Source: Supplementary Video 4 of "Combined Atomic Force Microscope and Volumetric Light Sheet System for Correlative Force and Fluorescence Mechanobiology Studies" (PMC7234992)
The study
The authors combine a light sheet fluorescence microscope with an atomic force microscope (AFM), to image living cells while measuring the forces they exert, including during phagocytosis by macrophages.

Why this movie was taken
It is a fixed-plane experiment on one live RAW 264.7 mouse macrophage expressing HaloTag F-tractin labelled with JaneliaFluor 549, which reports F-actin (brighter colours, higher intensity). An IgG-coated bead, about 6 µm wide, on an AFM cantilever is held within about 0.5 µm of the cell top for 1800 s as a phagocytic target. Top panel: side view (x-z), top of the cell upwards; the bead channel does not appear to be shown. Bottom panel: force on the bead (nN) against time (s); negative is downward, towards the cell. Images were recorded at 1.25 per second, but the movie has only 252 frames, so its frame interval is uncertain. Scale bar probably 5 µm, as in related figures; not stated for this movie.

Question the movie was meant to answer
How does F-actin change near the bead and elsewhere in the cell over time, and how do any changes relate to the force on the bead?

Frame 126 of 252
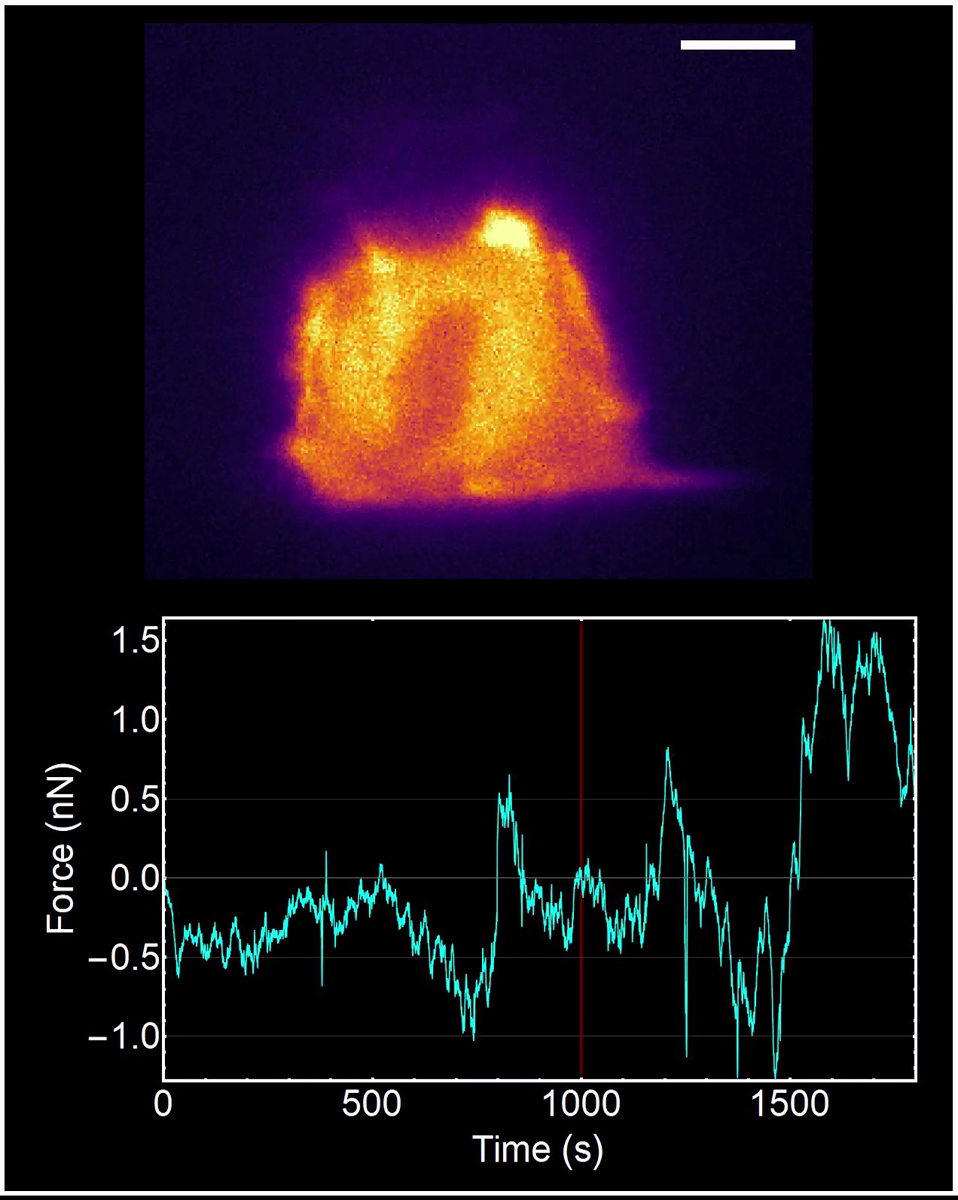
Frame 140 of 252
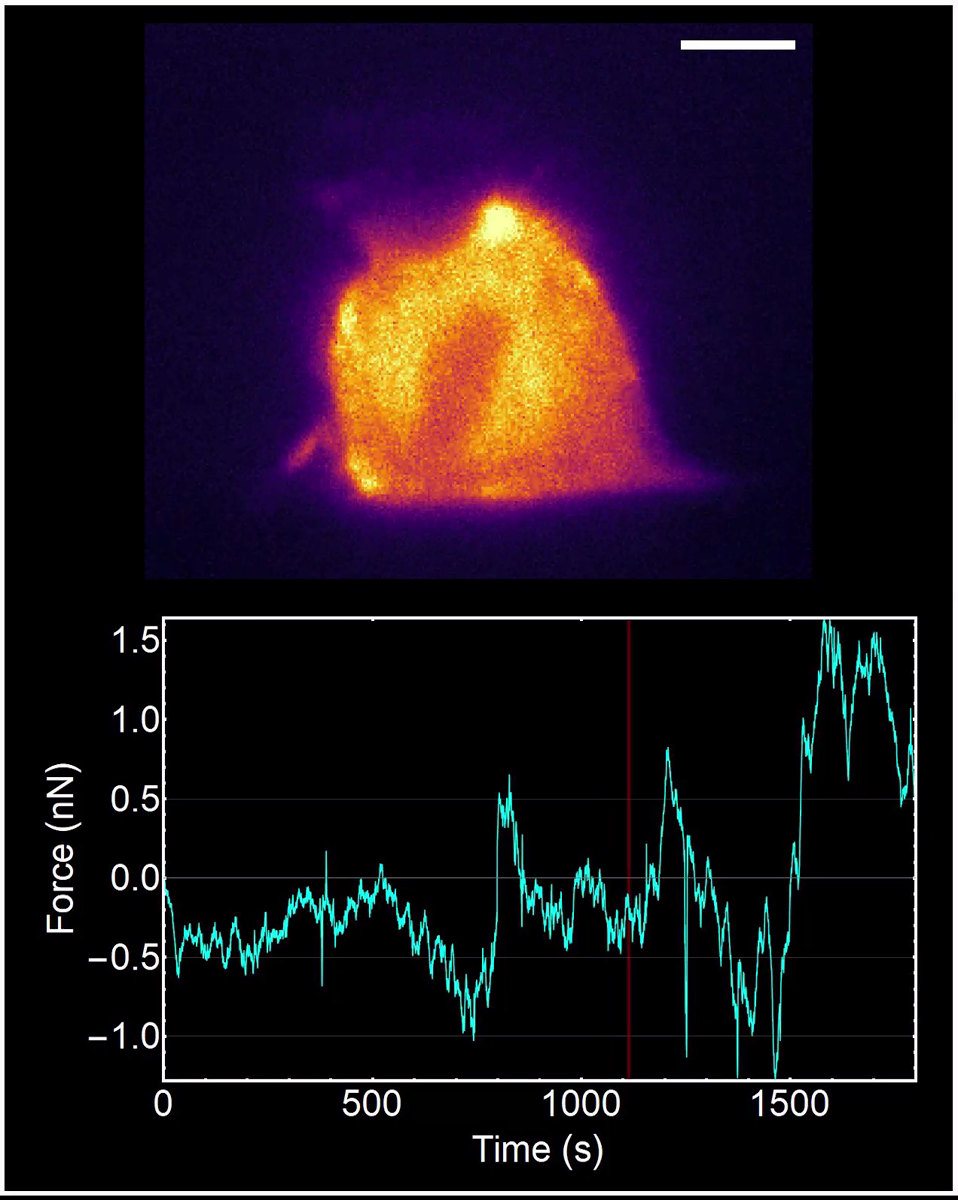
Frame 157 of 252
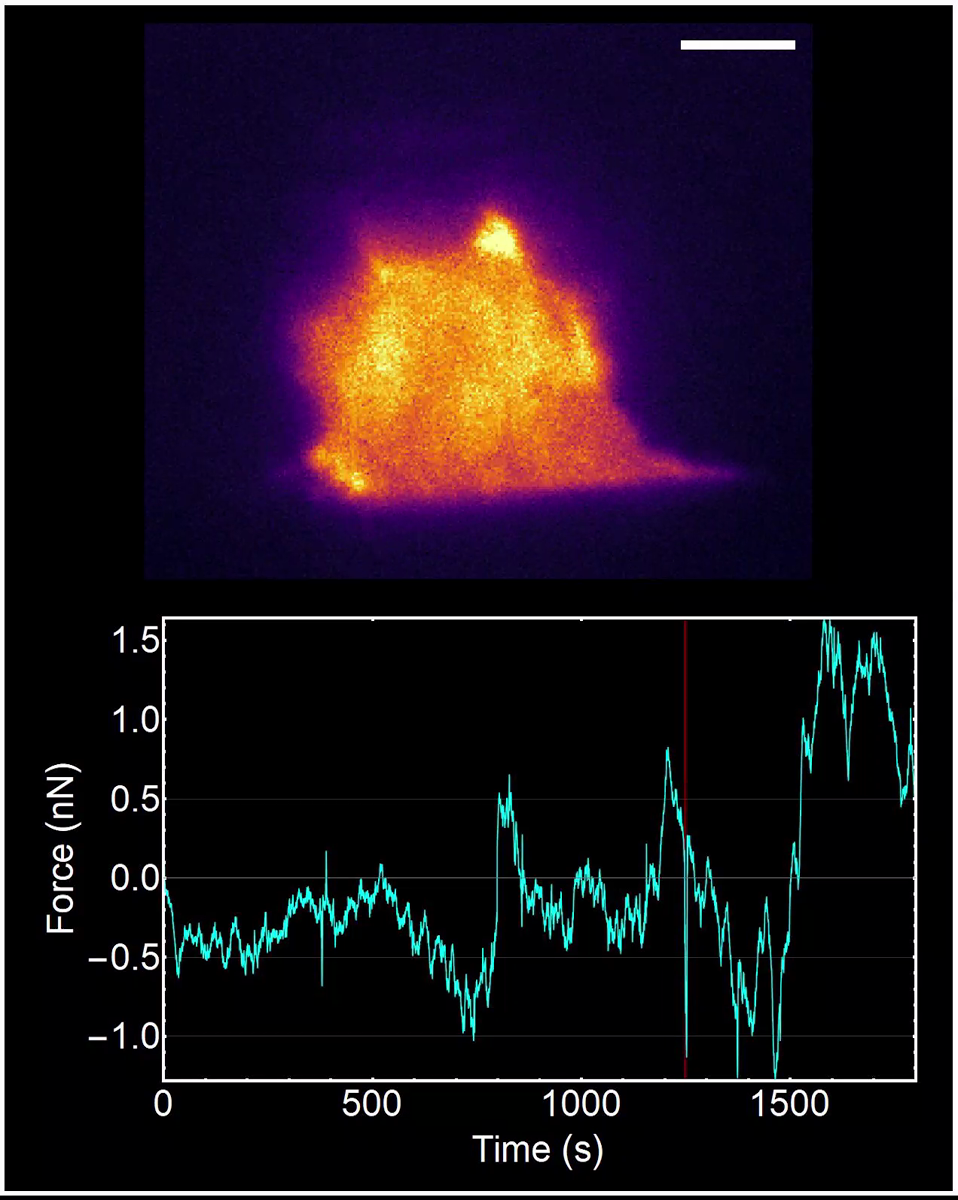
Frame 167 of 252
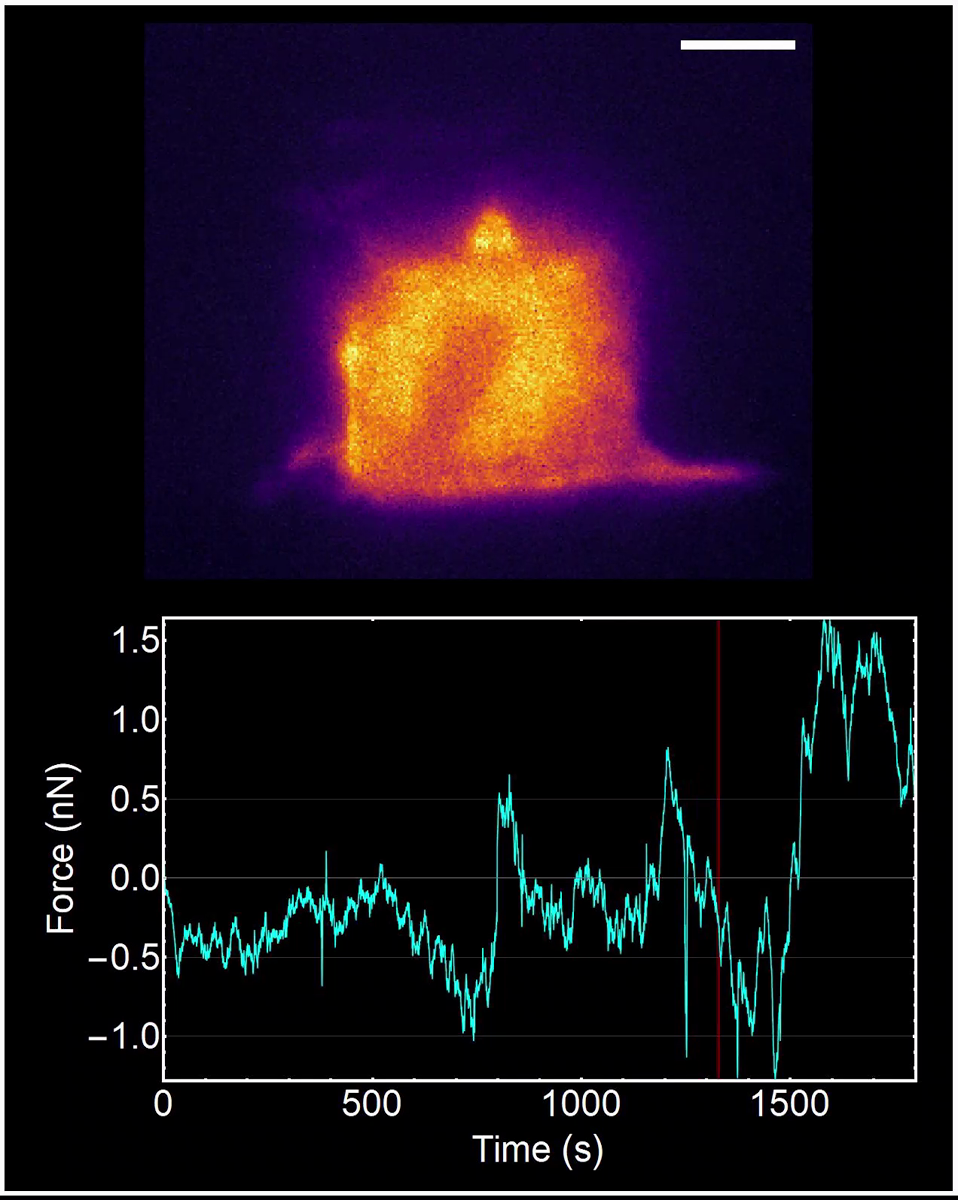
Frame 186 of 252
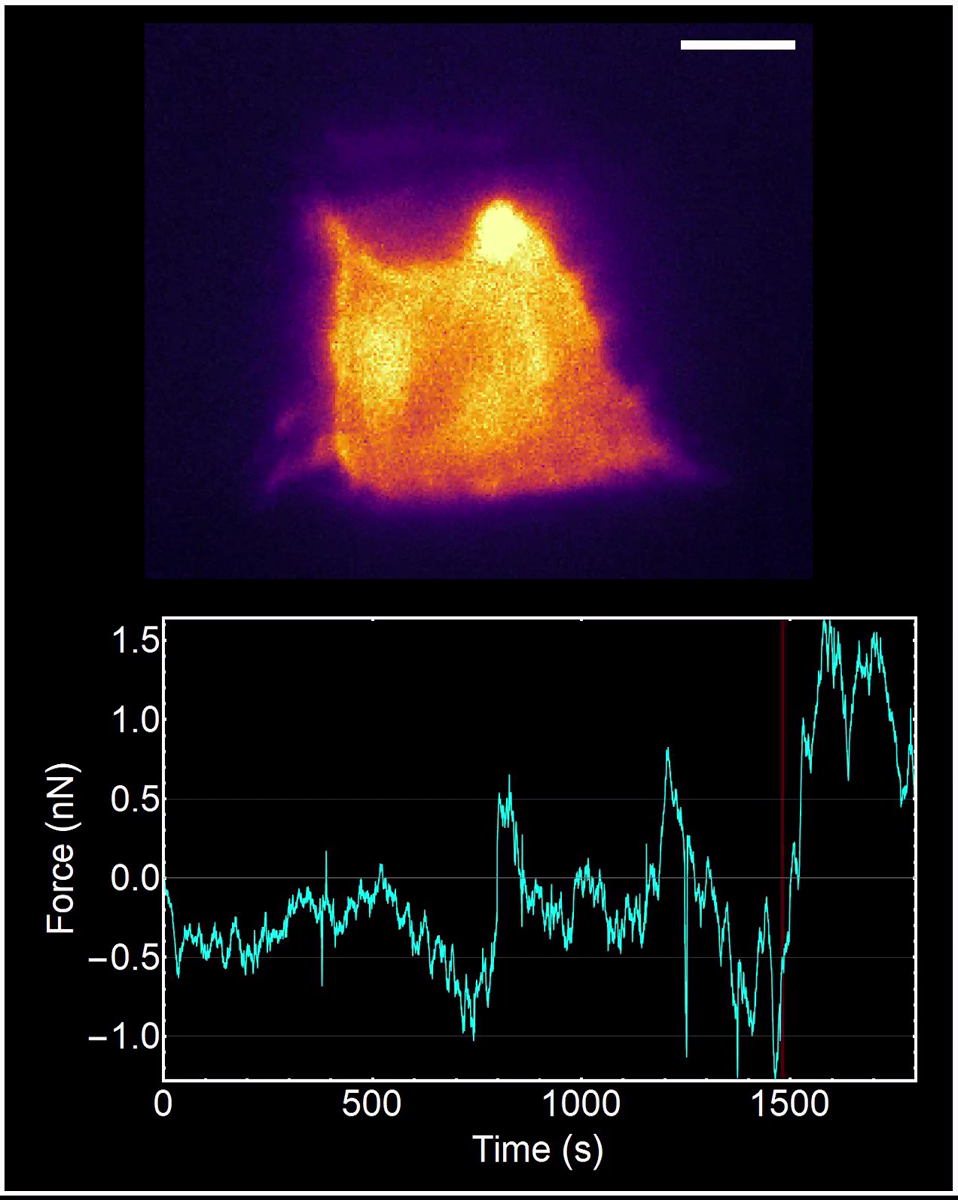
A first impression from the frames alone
The lasting cup appears to assemble rim first and floor last. Seen: a dense shoulder-side mass is present from about frame 115. A separate oblique process appears at the flank-side corner around frames 167-180 and fills with dense F-actin. Only after both arms stand does a floor band appear, starting near the flank-side arm (frames 187-194) and becoming continuous by frame 201. Established: the usual zipper description has receptor-driven actin first under the contact point and then advancing around the target. Inference: this cup may form by ruffle-like arms capturing the bead edges before its bottom is engaged. An off-centre plane could also reverse the apparent order.

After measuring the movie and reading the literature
Late cup looks rim-first, but floor came earlier
In this one cell the last, lasting actin cup on a tethered bead brightened at its sides before its bottom, but the same bottom had already lit up about 13 minutes earlier, so the late order does not show that the cup began at its rim.

First, what cannot be settled: there is one plane, no visible bead channel and no receptor marker, so whether the arms grasped the bead before its bottom was engaged cannot be tested directly here.

Engulfment of an antibody-coated target is usually described as a zipper: first contact triggers actin, which then advances around the target. The first reader proposed that this cup was built the other way.

The late sequence is real. Along a 6 um bead outline the right arm rises by frame 108, the left process near 180 and the floor at 190, at about 8 s per frame, whichever of nine bead positions is assumed. The left arm is less tidy. It appears with one of the largest changes of the whole cell body, so a change of plane is possible, then lies about 1 um off the bead outline by 186 and is steadily dense only after most of the floor.

The meaning changes with the earlier frames. At 89-91 a bright band covers the bead's bottom and spreads up the right side by 94-95. The authors show it at 715 s in Fig. 4a and call this time the beginning of cup development. This early cup is not purely floor-first: its left shoulder brightens first and a faint right projection already stands. But floor actin clearly came before the late cup, and a right projection stands in every frame from 90 to 186. So rim-before-floor holds in one of two bright cup events.

Between the two, the cell apex stays close to where the bead bottom should be, judged from a faint band one bead diameter above it. Contact is therefore inferred, not shown, and the match fails by up to 1.3 um at frames 183-210. The band also implies that the probe came down about 2 um, a caution for any link between late force and actin.

Neither of two other cells repeats a rim-first order. In Video 3 the floor is bright by frame 76 and the flanks near 150; in Video 5 a platform forms and then climbs (by eye).

The best reading, about 65%, is a second lopsided attempt on a target that cannot be swallowed. Ruffles that roll over Fc-receptor targets are published (PMC7948798), as are base-first actin and, in Myo1e/f-null cells, repeated attempts (PMC13142426). Left as new is one walls-first refilling in one cell; it does not challenge the zipper description.

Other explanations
(1) Rim-first capture by ruffles before the bottom is engaged: about 10%. For: late order; faint projections before the early floor. Against: floor actin at 89-91; apex at the expected bead bottom; left process moves off the outline; 0 of 2 other cells. Direct test (3D with bead and receptor marker) cannot be run here.
(2) Off-centre or shifting plane: about 17%, and may add to any reading. For: a large cell-body change at frames 180-181 (correlation 0.906 against a median of 0.978), just when the left process appears; the 183-210 mismatch; nucleus fades late. Against: the floor rise itself has no such change (0.982-0.989 at 187-196).
(3) Probe descent presses the bead in and floor actin responds: about 8% as main cause. For: about 2 um descent; upward force after 1500 s. Against: most descent precedes frame 182. Probe height was not recorded in what I can open. 
(4) Saturation or noise: rejected for order; affects peak values only.

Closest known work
Nearest, PMC7948798 (opened in passages): ruffles extend and roll over particles, frequently seen during Fc-receptor phagocytosis. Same: ruffle-built walls. Differs: free red cells; no floor-versus-rim actin timing in the passages read.
PMC13142426 (opened in passages): RAW cells with IgG targets form basal podosomes, then teeth, then a rim ring; repeated attempts are described in Myo1e/f-null cells and said not to be seen in wild type; rim lamellipodium loosely attached in 10% of wild-type cups. Same: base-first order, retries. Differs: free deformable targets; retries in mutants.
PMC8585483 (opened in passages): zipper advance, rim actin, pulling at the cup base early.
PMC6425032, PMC8191298: not opened, abstracts only.
Left as new: only that the floor can refill last in a second cup on a tethered bead, n = 1.

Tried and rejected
Duplicate or spliced frames: none before retraction. Wrong bead position: order kept under nine offsets. Whole-image drift at frames 100-105: rejected, probe and base move in opposite directions. Plane change during the floor rise: not seen; during the left process at 180-181: not excluded. Contact before frame 84: not usable, the band is too weak (strength 0.36-0.43 against 1.1 or more later). Circle fits gave 76 px for the early floor and 55 px for Video 3 against about 68 and 63 expected, so flank angles there are approximate. My first draft called the early cup simply floor-first; withdrawn, since its left shoulder led.

